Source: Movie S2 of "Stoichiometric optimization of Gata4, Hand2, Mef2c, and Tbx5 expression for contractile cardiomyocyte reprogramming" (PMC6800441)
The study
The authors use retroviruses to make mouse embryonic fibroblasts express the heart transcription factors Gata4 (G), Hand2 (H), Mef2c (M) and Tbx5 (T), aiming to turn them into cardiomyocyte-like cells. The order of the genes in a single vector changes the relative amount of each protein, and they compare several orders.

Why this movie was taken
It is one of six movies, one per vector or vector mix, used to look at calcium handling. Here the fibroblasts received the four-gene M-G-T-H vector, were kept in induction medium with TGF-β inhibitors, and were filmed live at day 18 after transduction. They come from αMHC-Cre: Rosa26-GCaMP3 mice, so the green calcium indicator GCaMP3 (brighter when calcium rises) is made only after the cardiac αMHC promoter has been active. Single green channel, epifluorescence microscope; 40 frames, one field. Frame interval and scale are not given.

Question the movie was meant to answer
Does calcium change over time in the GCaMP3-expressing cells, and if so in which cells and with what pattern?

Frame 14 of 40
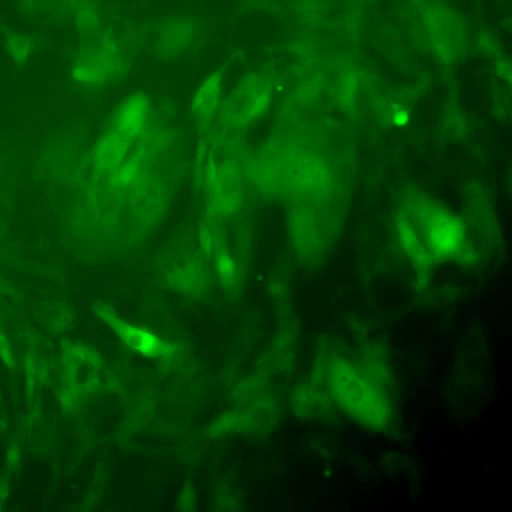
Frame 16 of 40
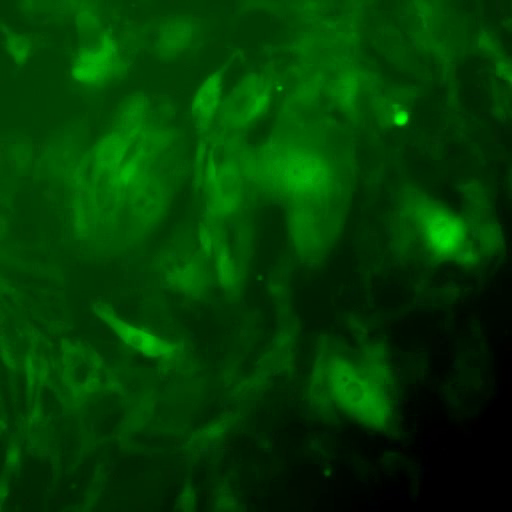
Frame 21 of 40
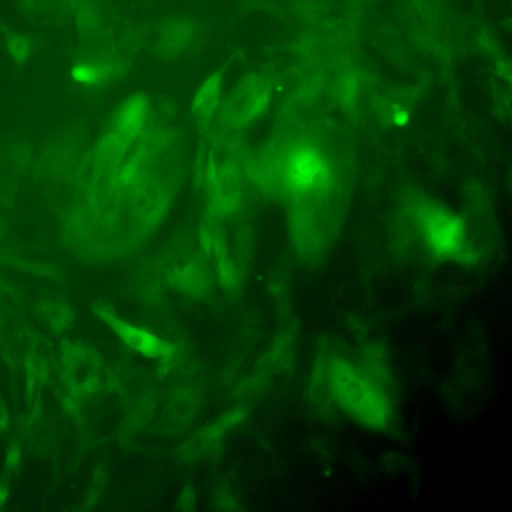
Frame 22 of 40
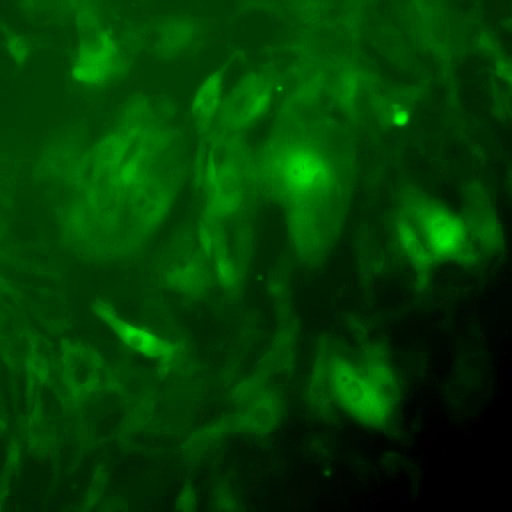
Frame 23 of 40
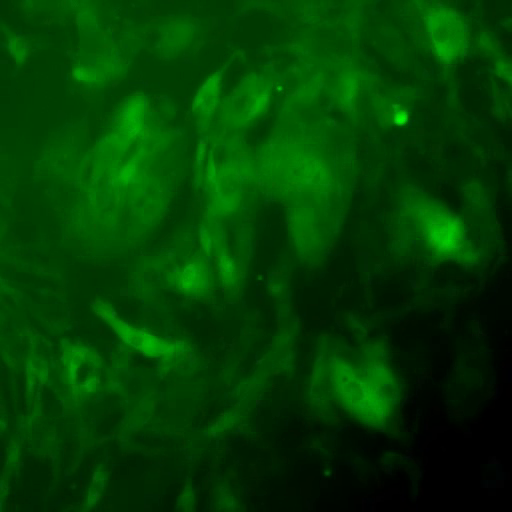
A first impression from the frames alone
Two distant cells may share a three-frame rhythm with a fixed one-frame lag. Seen: by eye, the upper-left patch is raised at frames 13, 16, 19, 22, 25 and 28. The notes place the upper-right cell's rises at 14, 17, 20, 23, 26 and 29. The patch therefore seems to lead by one frame for six successive beats. Earlier the two rose together, at 8 and 11. Known: same-frame comparison can miss coupling with a delay. Inference: delayed conduction through intervening cells is possible, though two independent cells of nearly equal rate would look the same over so few beats. The later record favours independence: the patch continues at about 31, 35 and 38, while the upper-right cell shows no clear rise after 29.

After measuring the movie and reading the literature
Two cells' matching rhythm is probably chance
Two far-apart reprogrammed heart-like cells flash about every three frames, and for seven beats one follows the other by one frame, but the lag is zero before and after, and unconnected cells with the same intervals would usually give such a match somewhere in this movie.

No test in this material can show coupling or rule it out: one cell was not stimulated, no gap-junction blocker was used, and the frame time is unknown. What can be tested is whether the timing exceeds coincidence, and by the widest test it does not.

Seen. The upper-left patch and the upper-right cell both rise about every three frames, in cell-shaped areas. Drift, repeated frames and lamp flicker do not explain it. From 13 to 29 the left precedes the right by one frame, as the first reader said. Over the whole movie the lag is one frame in 7 of 10 right-cell beats and zero in 3 of 10, at 8, 11 and 38. So it is not fixed. Two left-patch beats are split across frames; timing one of them at 29 cuts the run from seven to five. The right cell does not stop at 29: weak rises follow at 32 (marginal) and 38.

Tested. I shuffled every active spot's own intervals with random starts. In 87% of 400 surrogate movies some distant pair held a lag of one or two frames for seven beats, averaging 1.9 pairs; the real movie has one of 829. With the two rates kept and only timing randomised, 46% of trials match the run. Among the other five calcium movies, S1 has two such pairs of 1546; the other four have none.

Against my reading. This pair is the longest run of 829. Both mean intervals are about three frames. If the left rate is drawn freely, one pair reaches seven beats in only 2.4% of trials. With regular spots only, surrogates reach seven in 11% of movies, though the right cell falls just outside that set. Rate equality itself is therefore unexplained beyond coincidence.

Direction is undefined: the right leading by two frames fits nearly as well (0.75 versus 0.92). One-frame events and swinging amplitudes suggest undersampling, so the true rates may be aliased; this is inferred. Synchrony is detectable by the same method: S4 has many same-frame pairs, but scattered light or movement may contribute.

All four main figures were opened. Only Figure 3C shows this experiment and it plots cell counts; text, Methods and legends give no lag or coupling. The nearest opened paper, PMC3123623, shows fibroblast-bridged cardiomyocytes delayed by milliseconds and slipping in and out of synchrony. Nothing new is demonstrated here. For this one pair, independence of two similar-rate cells is the best reading, as the first reader leaned; weak, slipping entrainment stays open.

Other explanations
The decisive tests (stimulating one cell, gap-junction block, faster filming) cannot be run here.
1. Delayed conduction from UL to UR through intervening cells, about 6%. For: seven successive beats at +1. Against: 3 of 10 beats at lag 0; UR leading by two frames fits almost as well; no clear relay in the correlation maps, though dim relay cells could be missed. Published fibroblast bridges add 0.7-11 ms, but frame time here is unknown.
2. Shared drive (mechanical, paracrine or weak electrical) with slipping entrainment, about 8%. For: equal mean rate and a lag that stays within 0-1. Against: UR does not visibly follow UL; regular spots in the same field have mean intervals of 2.6-7.5 frames.
3. Aliasing of faster transients as the whole cause of the three-frame rhythm, about 6%; a contribution is more likely. For: one-frame events; UR amplitude swings 55 to 0.5 on a constant grid; part-cell fills at 29 and 38. Against: slower rhythms in the same field are resolved, for example the top cell at about 4-5 frames. It would not by itself show coupling.
4. Flicker, drift, repeated frames: rejected.

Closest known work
PMC3123623 (passages opened) is nearest: cardiomyocytes joined through fibroblasts synchronise with delays of 0.7-6 ms (one fibroblast) or 11 ms (two), and lose and regain synchrony. Same: delayed coupling via non-muscle cells, with slips. Differs: primary cells on a chip, electrical recording, connection shown. PMC3935923 (passages opened): GCaMP-reporter iCMs from MEFs with a TGF-beta inhibitor; a movie legend reports groups of iCMs beating synchronously at day 18. Differs: no lag reported in the passages read. PMC4579788 (passages opened): spontaneous calcium transients in iCMs; no pairwise timing in the passages read. PMC8178324 (not opened; abstract seen): beat intervals of single cells versus synchronised clusters. What is left as new: nothing demonstrated.

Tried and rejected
Flicker, drift, repeated frames. Contamination of the UL trace: a bright blob at (85,73) flashes at 10, 21 and 33, and the top of the patch mainly at 25 and 38, so the lower patch was used. Direction by lagged correlation: undefined, peaks one cycle apart. Circular shifts: 2 of 40 reach the +1 value (the observed one included); a weak test, as shifting keeps the rhythm. My first estimate of about 0.7 expected matches from 28 pairs was rough and is replaced by the surrogate movies; the regular-only surrogate is less favourable to chance (11% for a run of 7). My first statement that no other movie had such runs was wrong: S1 has two pairs. Positive controls: halves of UR give 0.82 at lag 0; in S4, 226 of 1177 pairs have same-frame runs of 6 or more, and all 13 of 28 hand-picked S4 pairs above 0.75 are at lag 0 after local background subtraction. Scattered light, focus or movement may contribute in S4, so it shows the method detects synchrony, not that S4 is coupled.

